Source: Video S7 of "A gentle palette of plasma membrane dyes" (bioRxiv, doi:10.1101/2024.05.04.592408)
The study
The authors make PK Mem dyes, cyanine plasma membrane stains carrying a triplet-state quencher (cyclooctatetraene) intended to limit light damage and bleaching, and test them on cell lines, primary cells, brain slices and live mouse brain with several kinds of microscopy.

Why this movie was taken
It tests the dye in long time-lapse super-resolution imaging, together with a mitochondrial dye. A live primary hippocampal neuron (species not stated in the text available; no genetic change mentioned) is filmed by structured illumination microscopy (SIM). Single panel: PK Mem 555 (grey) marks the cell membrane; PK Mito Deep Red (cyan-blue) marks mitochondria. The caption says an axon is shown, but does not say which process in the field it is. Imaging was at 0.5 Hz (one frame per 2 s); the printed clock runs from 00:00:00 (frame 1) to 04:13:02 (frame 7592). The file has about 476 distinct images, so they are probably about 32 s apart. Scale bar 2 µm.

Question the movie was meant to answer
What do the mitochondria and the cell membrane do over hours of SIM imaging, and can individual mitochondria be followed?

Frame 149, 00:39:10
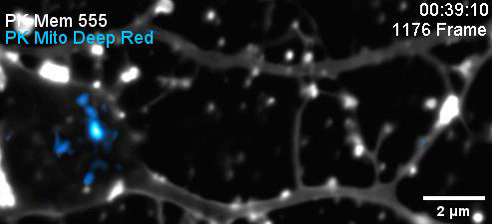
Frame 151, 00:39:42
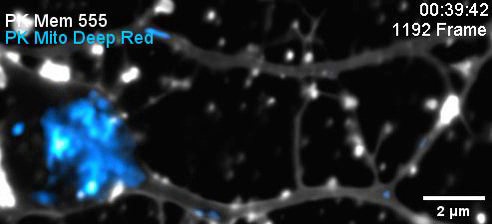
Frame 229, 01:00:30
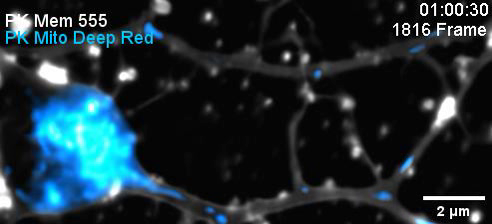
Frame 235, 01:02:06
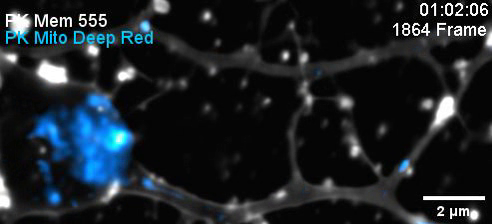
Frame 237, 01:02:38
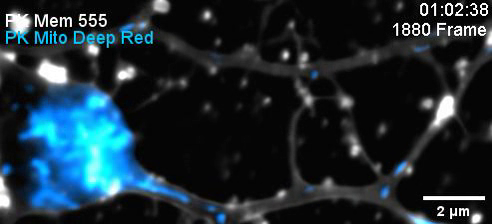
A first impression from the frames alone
Mitochondrial signal collapses and recovers across the field in about 32 s while membranes do not change. Seen: somatic PK Mito Deep Red falls to fragments and refills between neighbouring images (for example 00:39:10 to 00:39:42, 01:02:06 to 01:02:38, 02:03:26 to 02:05:02, 02:40:14 to 02:46:06). Neurite mitochondria often change together and return in place, while the process base and neurite outlines in PK Mem 555 look the same. Uneven cases (a soma-edge cluster stays bright at 01:02:06, the upper-neurite body at 02:40:14) argue against simple uniform scaling, although saturation limits that argument. Several images (01:04:46, 01:31:26, 02:17:18) have a grainy or hatched mitochondrial texture, as weak SIM modulation can give. Inference: the competing causes are instability of the far-red channel, a small focal change felt mainly by thick somatic mitochondria, or synchronous reversible depolarisation, perhaps tied to network activity. If biological, this would be a cell-wide mitochondrial potential rhythm.

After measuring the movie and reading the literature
Blinking mitochondria are probably an imaging fault
Mitochondria in one filmed nerve cell seem to vanish and return within about half a minute, all over the field at once and faintest first; unstable far-red imaging is the likeliest reason, but this displayed movie alone cannot rule out a real brief loss of mitochondrial charge.

The first reader saw mitochondria in a cultured hippocampal neuron vanish and return between images about 32 s apart while the membrane looked unchanged. This is one movie of one field. The deciding evidence, raw 2 s data or a potential-independent marker, is not available, so the cause is inferred.

The dips are real in the pixels. In 29 images the soma has less than half its locally expected signal. Other regions fall with it almost every time: the lower branch in 28 of 29 dips, the upper neurite in 28 of 28, the process base in 20 of 20. Neurite mitochondria go on fluctuating together after the soma is dark. Membrane brightness and sharpness do not follow, although a blur under about 0.5 px would have been missed. There is no rhythm.

How much a mitochondrion loses depends on how bright it was. At matched brightness, mitochondria of two neurites keep about the same share, 0.76 and 0.78 when bright (within 0.15 in 20 of 23 images) but 0.15 and 0.28 when dimmest (within 0.15 in 12 of 25). One branch mitochondrion becomes more volatile as it fades. So a fixed dark level turns a moderate shared drop into apparent disappearance. This explains why some bodies seemed spared, the reader's argument against scaling. It does not tell us what caused the drop: a uniform fall in potential viewed through the same dark level would look similar.

Three findings limit a technical verdict. Dips are not grainier than their neighbours (5 of 22 above local median), although the three images the reader named are unusually grainy, as is Fig. 6B panel #127 by eye. The soma loses more than neurites at equal brightness, in 17 of 17 images of the brightest band, and that excess does not follow local haze. Narrowed outlines fit clipping with or without defocus.

I still favour unstable far-red imaging, about 75%, including a small focus change. The drops are shared over the field, rarely last, and reverse within one interval, faster than I would expect of a redistributing cationic dye; a separate 640 nm laser makes a far-red-only fault possible. Depolarisation, about 10%, is not excluded: individual sudden losses with recovery are published for this dye. Confocal Video S4 shows no such dips, a weak control.

The paper describes only transport in this experiment. What is established is the synchronous, brightness-dependent dimming; mitochondrial brightness, counts and disappearances in Video S7 should not be read as biology without the raw data.

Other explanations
Small focus or illumination-depth change (part of the 75%, perhaps a third of it). For: excess soma loss; soma mitochondria fade over hours while grey signal in the soma interior slowly rises. Against: membrane sharpness unchanged (rho 0.09, p 0.25), but blur below about 0.5 px would be missed and profile narrowing no longer argues against it.

Synchronous reversible depolarisation (about 10%). For: PK Mito Deep Red depends on potential, and sudden losses with recovery are reported; excess soma loss; brightness dependence compatible through a black level; membrane channel unchanged. Against: no rhythm and almost no persistence between images; return within one 32 s interval is fast for redistribution of a cationic dye (established knowledge, inference here). Whether the upper neurite belongs to the same cell was not established; if it does not, a cell-wide account weakens.

Mitochondria leaving the plane one by one (under 5%). Against: simultaneous falls, return in place.

Compression or duplicated/spliced frames (under 5%). Against: no duplicates, smooth lateral drift. Mitochondrial colour does leak into the grey channel locally, so membrane prediction excluded mitochondrial areas.

The remainder is undecided between these or a mixture.

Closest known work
Nearest, opened in part: PMC12700901, lifetime imaging with this same dye; mitochondria showing sudden potential loss then recovery, likened to Mito-Flash in individual mitochondria. Same: dye, drop and recovery. Differs: lifetime readout; field-wide synchronous dips not described in the passages read. Only that synchrony would be new, and it is the feature an imaging fault best explains.
PMC10227022 (opened in part): out-of-focus background causes SIM artefacts; earlier background suppression is nonlinear and fails in dense structures. Same: class of fault. Differs: not time-varying.
PMC4648340 SIMcheck (opened in part): raw intensity variation and weak modulation strongly affect reconstruction. Differs: needs raw data.
PMC3587568 (opened in part): TMRM oscillations and waves in hippocampal neurons, slow, unsynchronised between cells.
PMC6872662 (opened in part): soma-wide synchronous mitochondrial calcium transients, most 60 s or longer, in vivo.
PMC8161535 (abstract only): PK Mito dyes.

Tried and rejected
Came out against my reading: absolute grain is not raised in dips (5/22 and 6/18), so the earlier rho -0.66 came from dividing by a lower mean and is withdrawn; haze quartiles inside the soma show no gradient in loss (0.07, 0.09, 0.07, 0.09); profile narrowing does not separate clipping from defocus plus clipping; dimmest-band neurites agree less well (0.15 against 0.28; within 0.15 in 12/25) than the first matched test, whose template included the tested image, suggested. Fitted gain and offset correlate only moderately across compartments (rho 0.28-0.59 and 0.66-0.81).
Rejected: periodicity; a pure multiplicative factor (dim pixels lose far more); one gain-and-offset curve for all compartments (soma loses more); selection of images by soma signal as the cause of the soma excess (it persists when images are chosen by branch or upper signal: 14/15 and 15/16 in the brightest band).
Some boxes in a check were misplaced or held label text and were replaced by drift-aligned regions in a check.

